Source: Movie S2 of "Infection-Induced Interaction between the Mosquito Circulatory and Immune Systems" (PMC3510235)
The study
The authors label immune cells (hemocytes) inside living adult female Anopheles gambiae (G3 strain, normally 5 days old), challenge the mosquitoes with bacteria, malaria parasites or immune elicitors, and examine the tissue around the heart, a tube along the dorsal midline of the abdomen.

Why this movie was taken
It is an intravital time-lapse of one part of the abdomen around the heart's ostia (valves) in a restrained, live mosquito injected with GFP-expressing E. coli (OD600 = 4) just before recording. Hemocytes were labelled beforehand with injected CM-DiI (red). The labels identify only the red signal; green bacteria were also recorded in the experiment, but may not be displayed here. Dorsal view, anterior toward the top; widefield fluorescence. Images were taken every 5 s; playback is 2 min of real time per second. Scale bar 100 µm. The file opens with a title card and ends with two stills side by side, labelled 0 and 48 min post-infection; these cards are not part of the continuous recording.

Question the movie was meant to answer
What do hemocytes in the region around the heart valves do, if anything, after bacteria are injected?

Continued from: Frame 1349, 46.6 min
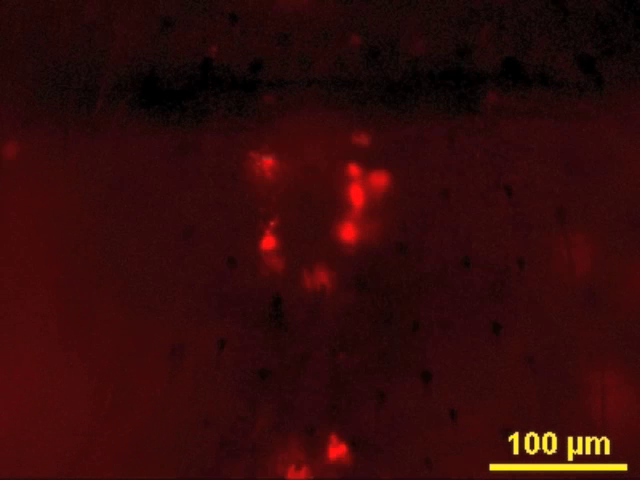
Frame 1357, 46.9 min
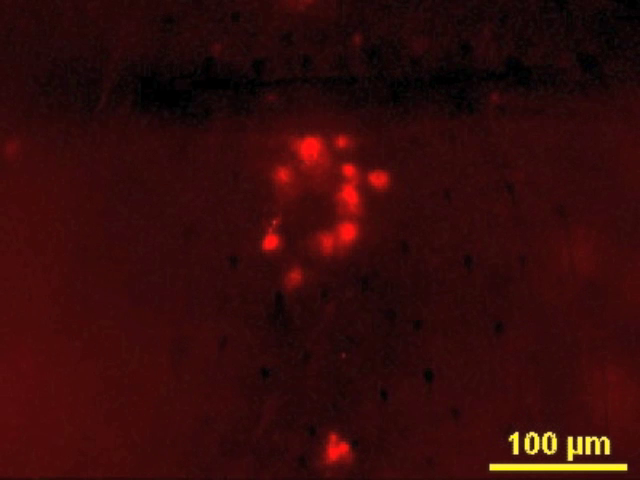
The valve region now holds more labelled hemocytes than at the start. About ten spots ring the heart's midline, against roughly six in the first view. Opposite the cluster, the granular object gives way within about 12 s to two compact spots. The more lateral one lies close to where that object was already compact at 46.3 min, so it is probably the same cell drawn inward again. The brighter spot nearer the midline had no counterpart there before, so it probably arrived separately or rose into focus, although a clump coming apart is not excluded.

The midline cell has probably moved forward to lie beside the cluster's rear cell, while its companion is back in its usual inward place. Between the next two samples, the two new spots, the midline cell, its companion and the anterior cell all shift rearward by roughly 5–15 µm, while the solitary cell and most of the cluster stay put. This shared motion favours cells riding on a heart wall that moves lengthwise over adhesion slipping cell by cell.

The extra posterior patch has gone, so it was not retained in view. The last two views look identical, probably a held frame, and do not prove that the newcomers are firmly attached.

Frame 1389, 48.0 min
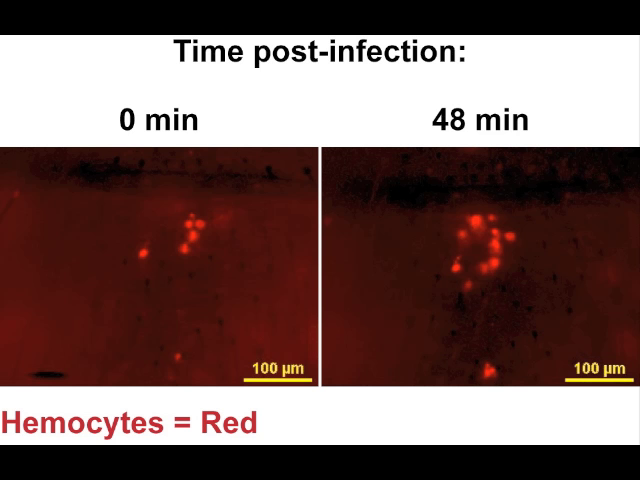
The hemocytes have built up around the valves, but this is a summary of two stills, so it adds no new behaviour. By the authors' clock, about six labelled spots near the ostia at 0 min become about ten at 48 min, on both sides of the heart. The original cluster and the solitary cell are recognisable in both, so the gain is mostly new cells joining residents. The single posterior spot has become a lobed group, so retention is not confined to the valves. The early view matches the first frame of the recording and the late view the held frame at 46.9 min, so it cannot show that the newest pair stayed attached.

Newcomers came in more than one way. The companion and the posterior addition appeared within seconds, as capture from hemolymph would look, while the midline cell and the last granular object drew inward over one to two minutes. The title's "migration" fits the second kind, but active crawling cannot be separated from dragging or rolling. Focus changes remain possible for some spots. Without an uninfected control here, infection cannot be separated from injection injury, and bacterial uptake is not visible.

The recording fills about 25 min of labels, so each label minute stands for nearly 2 min of life.

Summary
The mosquito's heart circulates hemolymph that enters through paired valves, so hemocytes attached beside them are well placed to meet blood-borne bacteria. Title card and drawings occupy the first labels. Living tissue first appears at 21.7 min, with about six CM-DiI-labelled hemocytes around the presumed ostia and one spot further back. Most of these kept their arrangement through abdominal lurches, so they were attached. Deeper, blurred material beside the cluster swung from the start. Its rear part drew inward, and by 32.3 min a cell stood near the midline behind the cluster. A bright cell joined a faint recurring spot in front of the cluster at 34.1 min, a companion appeared opposite by 37.1 min, and the posterior spot enlarged abruptly at 37.7 min. The later cells swung apart and together, probably riding on the heart wall. Another object drew in opposite the cluster from 45.8 min, and two spots stood there at 46.9 min, leaving about ten. By the authors' stills the recording covers 0–48 min post-infection, so each label minute is nearly 2 min.

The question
Partly answered. After bacteria are injected, labelled hemocytes accumulate around the valves and join cells already there; none of the originals leaves. The first frame, the 41.2 and 46.9 min frames and the closing stills show the rise from about six to ten. This agrees with other work, in which periostial hemocytes roughly double within the first hour of infection (PMC9038791) and injury alone does not raise them (PMC9449813). Arrival was mixed: some cells appeared within seconds, as if captured from hemolymph, while two approached from the side over one to two minutes, which could be crawling, rolling or dragging. Sampling at 5 s and focus changes limit these readings. The newest pair was not followed long enough to prove attachment. One animal without an uninjected or sterile-injected control cannot itself show that bacteria caused this. Uptake is not visible here, although in the authors' companion movie periostial hemocytes gather bacteria within 15 min.

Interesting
1. Hemocytes seem to occupy supports of different mobility: the later pair swings between about 35 and 87 µm apart (37.0–46.9 min) while most original cells barely move. Newcomers may bind the heart wall and residents less mobile tissue. Moderately sure; fast imaging with labelled heart muscle and alary muscles would test it.

2. The posterior spot gains about 1.6-fold in labelled signal within 12 s at 37.7 min and stays enlarged, while tissue between it and the valve cells stays nearly empty. A cell joining an attached one explains this better than division. An attached hemocyte may seed further adhesion, or that site may be locally sticky. Fairly sure of the arrival, unsure of the cause; ablating the first cell before infection would help.

3. An original cell may not be fixed: the gap between the cluster's middle cell and its inner anterior neighbour shrinks from about 22 to 9 µm by 41.2 min. It may creep toward its neighbour, or a deeper newcomer may merge with it in widefield. Low confidence. Confocal imaging with differently coloured resident and circulating hemocytes, against sterile-injected controls, would separate these.

